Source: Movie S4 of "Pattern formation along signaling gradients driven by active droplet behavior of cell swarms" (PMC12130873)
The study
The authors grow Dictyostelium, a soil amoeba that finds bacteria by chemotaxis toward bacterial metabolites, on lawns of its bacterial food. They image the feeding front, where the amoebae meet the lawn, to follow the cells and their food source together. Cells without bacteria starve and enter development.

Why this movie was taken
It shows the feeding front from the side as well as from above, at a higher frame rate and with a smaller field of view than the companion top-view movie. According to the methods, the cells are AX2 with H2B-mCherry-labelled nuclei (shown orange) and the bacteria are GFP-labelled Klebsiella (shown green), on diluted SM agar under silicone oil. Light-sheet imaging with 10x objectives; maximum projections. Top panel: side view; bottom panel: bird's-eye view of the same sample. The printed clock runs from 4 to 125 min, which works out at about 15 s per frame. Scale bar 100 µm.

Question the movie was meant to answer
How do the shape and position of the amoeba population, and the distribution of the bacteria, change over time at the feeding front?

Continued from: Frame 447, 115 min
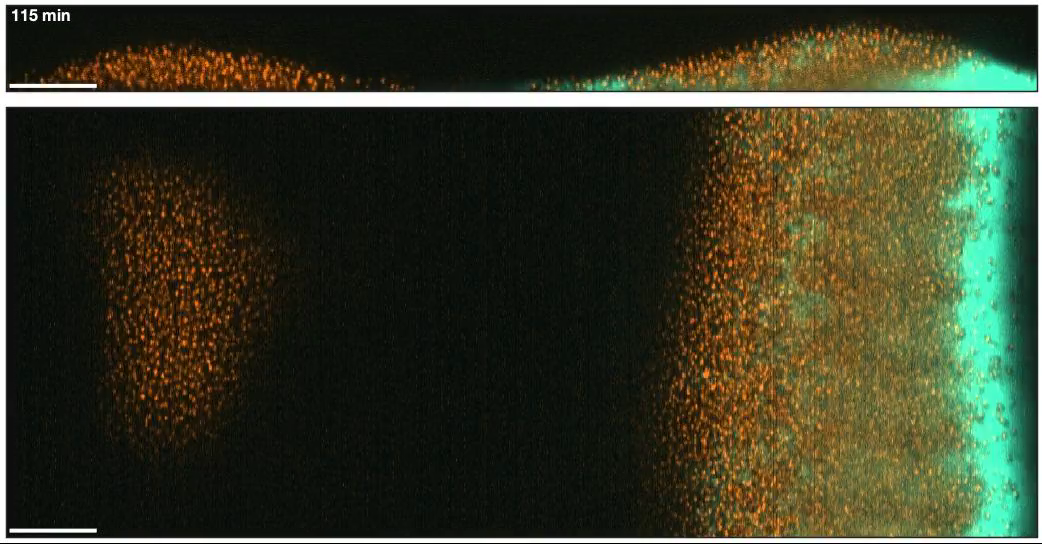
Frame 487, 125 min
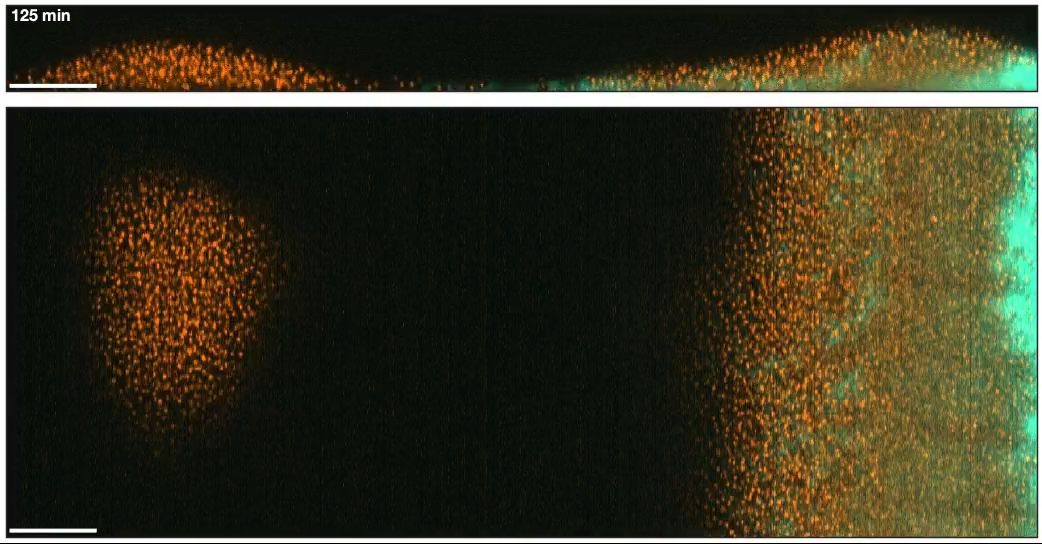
The feeding band is still advancing and stretching, but its tail has not detached by the end of the movie. In 10 minutes the front moved about 50 to 70 µm, unevenly, leaving a bacterial pocket along one stretch. The ridge is now cut off by the field's edge, so its size can no longer be compared. The band's rear edge seen from above made about 40 to 65 µm, but the low tail behind it, visible only from the side, stopped altogether. The tail therefore lengthened and its slope flattened into a long shoulder, as the mound's did near 41 min. The GFP-poor zone deepened as more cells probably finished their prey. Changing GFP patches show between nuclei at its inner boundary, and side-view traces of GFP remain behind the tail, supporting residue on the agar.

The rear group became shorter and rounder, its visible length falling from about 320 to 295 µm, while its inner bulge stopped extending. Its hump grew from about 50 to 54 µm. It looks brighter because it is taller: its surface nuclei are no more closely spaced than before. Heaping into a dome strengthens the case for gathering, perhaps through cell-cell adhesion, early starvation signalling or a surface-tension-like pull, but no streams are visible, so developmental aggregation is not shown.

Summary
Dictyostelium amoebae crawl into the Klebsiella lawn and eat it by phagocytosis, probably guided by bacterial metabolites. At 4 min most cells form a multilayered mound about 300 µm wide and 70 µm high, with scattered scouts already in the 20 µm lawn that wander without net direction. The front advances about 750 µm in two hours, near 6 µm/min. A bacterial ridge rides ahead of it and a wedge of bacteria extends beneath the leading cells. The exposed ridge roughly doubles in width, from about 35 to 70 µm, while staying about 40 to 48 µm high, so feeding removes nearly all the bacteria met but not quite all.

From about 33 min rear cells lose GFP and slow, probably because prey and attractants run out near them. From about 44 min rear surface cells reverse and crawl away from the lawn at 5 to 13 µm/min, while cells on the band's rear slope hurry forward at 10 to 15 µm/min; this divergence drains the middle. Two humps are clear by 52 to 58 min, the saddle is about 15 µm thick at 71 min, and few cells remain in it by 100 min. The feeding band then travels at near-constant width until 85 min. The rear group retreats until about 85 min, loses its GFP, and fills out along the old edge. It then shortens, rounds and rises slightly, without closer nuclear spacing. Meanwhile the feeding band draws out a second GFP-poor tail, still attached at the end.

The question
The amoeba population advances as a dome-shaped band, stretches (33 to 41 min), splits by opposite cell streams (44 to 71 min), and ends as a travelling feeding band plus a rounded rear group (125 min). Bacteria stay confined mainly to the intact lawn, the ridge and the wedge. GFP within the band falls toward its rear, with traces left behind that later fade. The movie answers clearly for shape, position and overall bacterial distribution; 4, 33, 46, 58, 85 and 125 min show it best. It answers only partly for detail: ingested and free GFP cannot be separated, the view from above loses cells lower than about 30 µm and dims the lawn, and the ridge reaches the field's edge. It does not show the cause of the split.

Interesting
1. *Shedding by reversal.* The rear group is not just left behind: its cells turn round. Loss of attractant alone would explain stopping, not reversal, so another cue, mutual attraction or a surface-tension-like pull may act. Dictyostelium also migrates up oxygen gradients (PMC8378850), another candidate. The reversal is fairly sure, its cause a guess. This movie shows one split and a second tail; the longer companion top-view movie shows repeated shedding. Chemotaxis mutants, uniform added folate and an oxygen sensor would test the cause.

2. *A cohesive rear group.* Shed cells round into a dome that grows from about 47 to 54 µm between 85 and 125 min. Cell-cell adhesion, early starvation signalling or capillary forces under the oil could do this. Rounding is fairly sure, since the companion movie's clumps also round up, but the mechanism is unknown. Adhesion mutants, a cAMP reporter and imaging without oil would separate these.

3. *Ridge and residue.* The widening ridge implies that cells push bacteria as well as eat them, and GFP patches behind suggest uneaten or expelled material, later cleared by the cells left there or lost from view. I am moderately sure of pushing and unsure of the residue's identity. Inert beads in the lawn would test pushing; a membrane marker with high-resolution imaging would show whether the GFP lies inside cells.

